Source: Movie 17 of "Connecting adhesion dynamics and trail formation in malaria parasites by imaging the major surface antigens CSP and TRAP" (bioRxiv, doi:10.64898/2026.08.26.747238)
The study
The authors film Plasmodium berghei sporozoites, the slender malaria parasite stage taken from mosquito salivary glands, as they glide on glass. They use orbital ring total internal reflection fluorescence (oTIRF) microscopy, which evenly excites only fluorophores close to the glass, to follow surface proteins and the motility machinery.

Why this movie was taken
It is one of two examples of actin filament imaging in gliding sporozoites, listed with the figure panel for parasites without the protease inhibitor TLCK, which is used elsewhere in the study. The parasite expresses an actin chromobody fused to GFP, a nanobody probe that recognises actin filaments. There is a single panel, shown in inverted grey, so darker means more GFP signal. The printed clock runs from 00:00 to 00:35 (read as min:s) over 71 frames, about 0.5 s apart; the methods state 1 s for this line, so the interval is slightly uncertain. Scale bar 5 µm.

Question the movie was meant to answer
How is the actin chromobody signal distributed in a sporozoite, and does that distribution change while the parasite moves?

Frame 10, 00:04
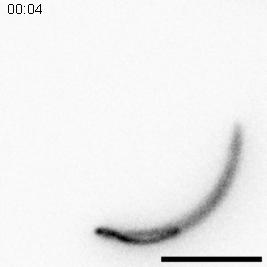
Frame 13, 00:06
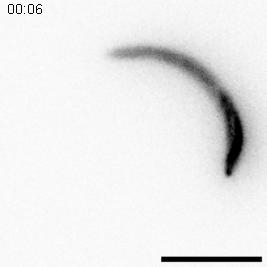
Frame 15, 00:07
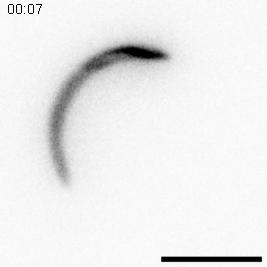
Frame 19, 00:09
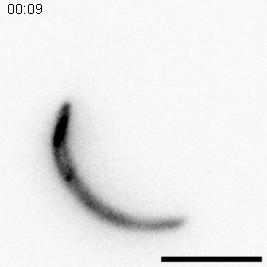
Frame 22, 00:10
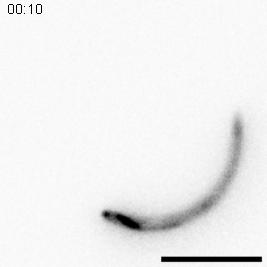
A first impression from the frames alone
Patch, rails and forward mark may outline one pale organelle, such as the nucleus. The notes treat the forward accumulation and the early rails separately. The rails end near 4 µm from the rear (frames 10 and 13), close to where the forward mark later recurs (frames 26-27, 31, 39, 42, 47, 49), and a paler stretch always lies between that mark and the rear patch. One simple geometry joins them: a body that excludes probe, with actin signal at both ends and along its sides. From other work cited in the notes, chromobody signal gathers near the nucleus in about a fifth of sporozoites. Inference: this could be a perinuclear actin cage that helps couple the nucleus to the moving cortex, or simply filaments deflected around a bulky organelle.

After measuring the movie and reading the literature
Patchy actin tail: nucleus reading not supported
In one gliding malaria parasite, actin lies in a dense rear patch and a second mark further forward with a dimmer stretch between them; that stretch is about as bright as ordinary cell body and later closes up, so nothing here shows it is the nucleus, and the authors already describe the pattern as a helical actin bundle.

The first reader proposed that a dense rear patch, two rails and a forward mark outline one pale organelle, perhaps the nucleus. The decisive test, a nuclear marker, exists in none of the movies opened, so identity cannot be settled here.

The parts are real, in this one cell. A forward mark stands apart from the patch in 24 of 26 frames between 25 and 50, peaking 3.7 µm from the rear, with the gap lowest at 2.9 µm. Paired rails appear in 7 of 71 frames and in no control stretch.

The organelle reading makes two predictions that can be tested. First, the gap should be darker than ordinary cytoplasm. It is not clearly so: the raw median is 1.28 times the forward body, and 1.08 after approximate correction for glare from the patch, with 10 of 24 frames slightly below 1. In the TLCK-treated cell the gap is marginally below body (median 0.97, 55 of 82 frames). A weak deficit is possible; strong exclusion is not seen. Second, the gap should persist. It does not: no separate mark is detected in 21 of 21 frames after 50, when the patch front has advanced. In Movie 16 a loop closes within 1.5 s, and its lumen is no darker than the body in 4 of 4 frames. A rolling cell could hide a fixed body, so this weakens the reading without excluding it.

The authors already offer another account: a helical structure reaching several micrometres from the rear. Their figure includes two of the reader's frames, 10 and 19. My measurements are compatible. Patch and mark are oblique in the same direction in 24 of 24 frames, and signal shifts back across the gap in 22 of 24, though only 10 exceed control scatter. Winding itself is inferred from flat images, and the TLCK-treated cell leans weakly the other way in 65 of 82 frames, which a single fixed-handed helix does not explain.

One lead remains. The forward mark lies at 34-35% of body length in both cells that have one, near where the paper's cartoon places the ER and rear edge of the nucleus. The nearest earlier work reports chromobody at 'nucleus and back' in about 10-20% of sporozoites, so perinuclear actin is not new. If anatomy matters, the mark is a better candidate than the gap. DNA dye during ring-TIRF imaging would decide.

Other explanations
1. Pale stretch = nucleus or other probe-excluding body with marks at its poles (about 8%). For: gap steady in frames 25-50; 10 of 24 frames here below 1 after halo correction, and 55 of 82 in Movie 18 below 1, though the median deficit there is 3%. Against: median not darker in this cell; no separate mark in 21 of 21 late frames; Movie 16 lumen not darker and closes in 1.5 s; the Fig. 4A cartoon puts the nucleus at about 35-50% of length, ahead of the gap at 22-34%. A small chromobody-GFP may enter nuclei anyway (established knowledge), so lack of darkness weakens but does not exclude this. A roll or change of optical section could also hide a fixed body.
2. Forward mark = actin at or in the nucleus, or by perinuclear ER (about 15%). For: at 34-35% of length in 2 of 2 cells with a mark, near the ER and nuclear rear in the cartoon; 'nucleus and back' labelling is published. Against: no DNA marker; no mark after frame 50; Movie 16 lacks a separate mark.
3. Contact, roll or illumination alone (about 17%). For: abrupt changes at frames 8-10; mark strength varies with position on the circle (r2 0.30, permutation p 0.017, one of four quantities tested, frames not independent). Against: mark stays at one cell position with a consistent tilt; it more likely modulates visibility.

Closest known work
Nearest: PMC9439217 (opened; text only): P. berghei sporozoites, actin chromobody, widefield with Hoechst. Rear signal dominates; about 10-20% show 'nucleus and back'; proposes a link to the Toxoplasma nuclear actin ring. Same: two-site pattern and the perinuclear idea. Differs: DNA dye used, no helix resolved.
PMC12019134 (opened): tomography of P. falciparum sporozoites; about 60% of observed F-actin is inside the nucleus, near its membrane; discusses the cage idea. Static, other species.
PMC6893294 (opened): Toxoplasma perinuclear F-actin continuous with the rear pole, during invasion rather than gliding.
PMC3289632 (opened): actin antibody at the nucleus or its periphery in fixed P. berghei sporozoites, with DAPI.
PMC10412601 (abstract only): actin path in Cryptosporidium sporozoites.
Left as new: only the time course and position of the forward mark in this one published cell, with a match in one TLCK cell.

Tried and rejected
First midline method (circle fit) mis-centred the rear; replaced by geodesic tracing. First patch-edge and gap measure jumped across the mark; replaced. First Movie 18 run failed; repeated. The uncorrected claim that the gap is brighter than the body was dropped: halo correction reduces it from 1.28x to 1.08x. An apparent tilt reversal in Movie 16 between frames 6 and 7 is not used: the cell is nearly straight and the inner/outer assignment may have flipped. No drift of the mark in frames 25-50 (rho -0.01) and no link with the patch edge (rho -0.09): neither supports a bundle that slides as one piece. Movie 16 frames 1-2 not measured because the rear touches the scale bar.

